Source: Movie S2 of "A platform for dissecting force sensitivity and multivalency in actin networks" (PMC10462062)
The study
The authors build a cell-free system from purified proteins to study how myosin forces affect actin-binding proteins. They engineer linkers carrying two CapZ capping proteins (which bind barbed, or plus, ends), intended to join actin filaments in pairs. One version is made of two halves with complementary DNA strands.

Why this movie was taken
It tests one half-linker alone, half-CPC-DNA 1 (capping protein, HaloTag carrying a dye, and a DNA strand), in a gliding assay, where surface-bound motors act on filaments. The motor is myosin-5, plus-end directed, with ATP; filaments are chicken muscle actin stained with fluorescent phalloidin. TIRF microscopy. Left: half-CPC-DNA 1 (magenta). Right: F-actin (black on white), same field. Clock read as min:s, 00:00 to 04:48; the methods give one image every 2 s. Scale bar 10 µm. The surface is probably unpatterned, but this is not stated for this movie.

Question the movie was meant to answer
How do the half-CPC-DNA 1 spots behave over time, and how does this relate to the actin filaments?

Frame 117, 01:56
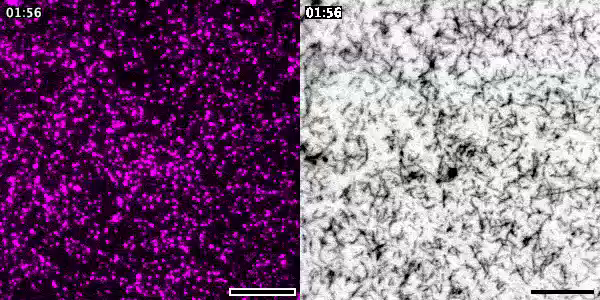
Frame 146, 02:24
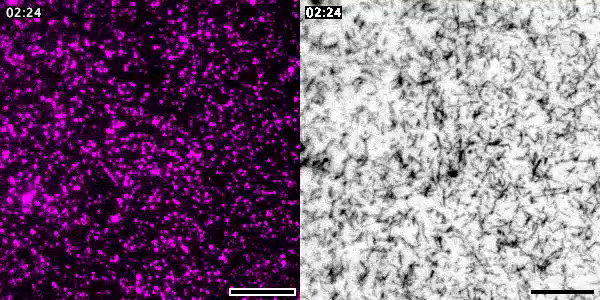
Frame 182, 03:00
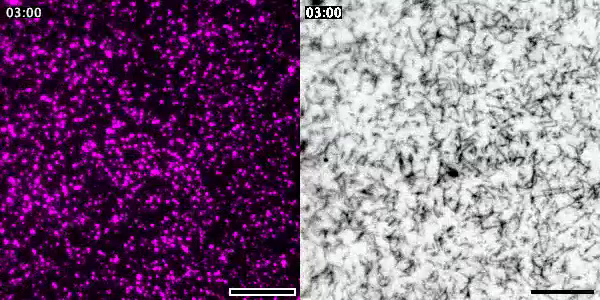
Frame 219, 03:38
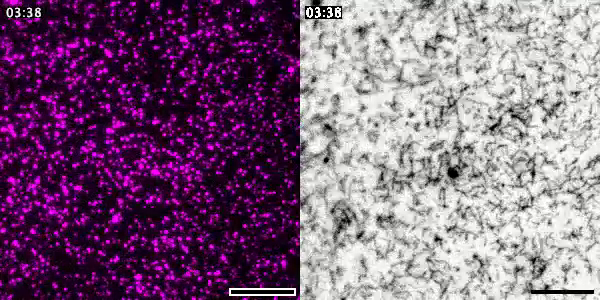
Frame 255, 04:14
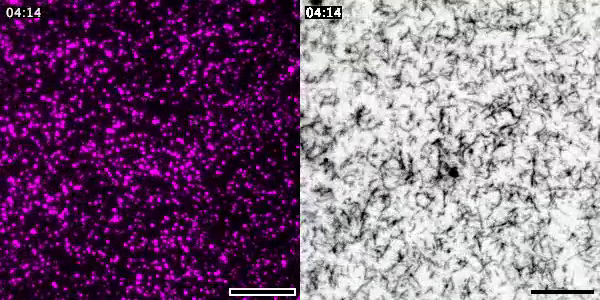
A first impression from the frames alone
A short straight filament stays in one place for about three minutes among gliding filaments. Seen: from about 01:46 a short, straight, upright filament recurs directly below the core at the same position and angle in most later sheets (e.g. 01:54, 02:18, 02:44, 03:08, 03:24, 03:58, 04:38), while neighbours turn over within seconds. It briefly looks doubled near 03:38. The notes do not describe it. Established: surface myosin-5 pushes a filament pointed end first; a filament held at its leading end tends to buckle or spiral, while one held at its trailing barbed end is pulled straight. Inference: the lasting straightness fits a tether at the barbed end, possibly a half-CPC-DNA 1 stuck to the glass. That would make the immobile CapZ pool a load-bearing anchor, relevant to measuring CapZ under motor force. Inactive motors along its length, or successive filaments occupying one site, are alternatives.

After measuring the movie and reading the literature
One actin filament stays put among gliding ones
One short, straight actin line holds its place for about three minutes while others glide past, with a capping-protein spot at its lower end, but many similar motionless lines, including 40 of 40 in the first minute of a related movie, have no steadily labelled end, so ordinary sticking to the surface is likelier than a capping-protein anchor.

What cannot be tested comes first. No movie of this paper lacks capping protein, and force, polarity and free-end motion cannot be read here. The cause of the stuck filament is inferred.

The filament itself is real. A 3 µm line keeps its sideways position to 0.3 px from about 01:46, stands out in 95 of 95 distinct images and appears in the codec refresh frames, so neither drift nor compression makes it. Its doubling near 03:38 is real. Other filaments glide along the same line, but its two ends return to the same positions in 4 of 6 windows, which favours one filament over a queue. The two gapped windows leave the queue possible.

It is not exceptional. Of 37 straight static segments in the same period, 20 persist through every image. The contrast with neighbours that 'turn over' is overstated.

The proposal was that half-CPC-DNA 1, stuck to glass, holds the barbed end. The other channel gives some support: a spot slid in over about 20 s and stopped at the lower end as the line became complete; none marks the upper end. Yet capping protein binds barbed ends whatever holds the filament, so an end spot does not show load. The spot then lost about 60% of its signal while the line stayed; bleaching could do that, as the paper shows for CPC in Fig. S2E.

The wider count is mixed. In Movie S3 static segments carry an end spot above chance, 10 of 25 against 4.0 at one setting, p <0.001 to 0.061 over six. Movie S1 has 2 of 17 against 0.43 (p 0.03), possibly including the tug-of-war pair. Movie S2 shows no excess, with limited power. In Movie S4 none of 40 static segments has a steadily labelled end in the first minute, when dye is brightest. So static, straight filaments do not require a visible capping protein, although unlabelled protein is not excluded.

The likeliest account is sticking at several points, by inactive myosin-5 or the glass, with capping protein present as a passenger. Pinning by dead motors or surface defects is already in print (PMC12056559; PMC6494787). The source reports surface-adhered half-CPC-DNA in the movie legend; Figs 1, S2 and S3, which I viewed, do not show or discuss it holding filaments. What is left as new is the untested anchor idea. Sparse filaments on motors with and without surface half-CPC-DNA would settle it.

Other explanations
Barbed-end tether by glass-stuck half-CPC-DNA 1 (~20%). For: one spot exactly at one end, which moved in and stopped as the line became complete; straightness fits a trailing-end tether; S3 static segments carry an end spot above chance (10 of 25 vs 4.0, p=0.004 at one setting; 7 of 20 to 10 of 31 at others; middle of segments not enriched, p 0.08-0.67). Against: capping protein binds barbed ends anyway, so an end spot does not show that it bears load; the bright spot fades while the line stays; no excess in S2; 0 of 40 in S4. Chance of a peak within 0.5 px of either end is ~2% from measured density (inference), but this one filament was selected, not sampled (n=1).
Serial filaments in one site or path (~13%). For: gliding filaments run along the line, intensity varies several-fold, it doubles at f213-221, and is gapped at f199-211 and f253-262. Against: the same two ends within ~1 px in 4 of 6 windows.
Compression or drift artefact (<2%): excluded by refresh frames and registration.

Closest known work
Nearest: PMC12056559 (opened, passages): states that surface defects or inactive motors can pin a filament in gliding assays; simulates spiralling and beating. Same: pinning. Differs: simulation, end-pinned and bending, no capping protein.
PMC6494787 (opened, passages): ATP-insensitive 'dead heads' obstruct sliding, and blocking or removing them raises the motile fraction. Differs: skeletal heavy meromyosin.
PMC3578877 (opened, passages): labelled CapZ on trailing plus ends with no consistent effect on velocity. Differs: mobile cargo; no glass anchor in passages read.
PMC7583892 (abstract only): gelsolin-attached actin held on a trapped bead while motors pull. Differs: deliberate, not on glass.
PMC10462062: source, opened.
Left as new: only the untested idea that surface-adhered half-CPC-DNA holds filaments under load.

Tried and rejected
Compression residue (line present in six refresh frames). Drift (≤0.2 px). Uniqueness (20 of 37 segments equally persistent). Channel misregistration (cross-correlation peak at 0,0 but only 0.06; transient-spot control works). End association in S2: none (12-14 of 36-39 observed vs 8.8-12.3 at looser thresholds; 6-8 of 26 vs 6.4-8.9 at the strictest); power 45%, 73%, 93% for 20%, 30%, 50% injected. S2 segment middles were depleted of spots at some settings (1 of 39, p 0.999), unexplained. Bleaching of the target spot: the median static spot keeps 93%, 12% fall below 40%, the target falls to ~38%, so loss may be bleaching or departure. First S1 end-label control overlapped the arrow overlay; repeated with large coloured blobs removed. Free-end fluctuation: not measurable here.

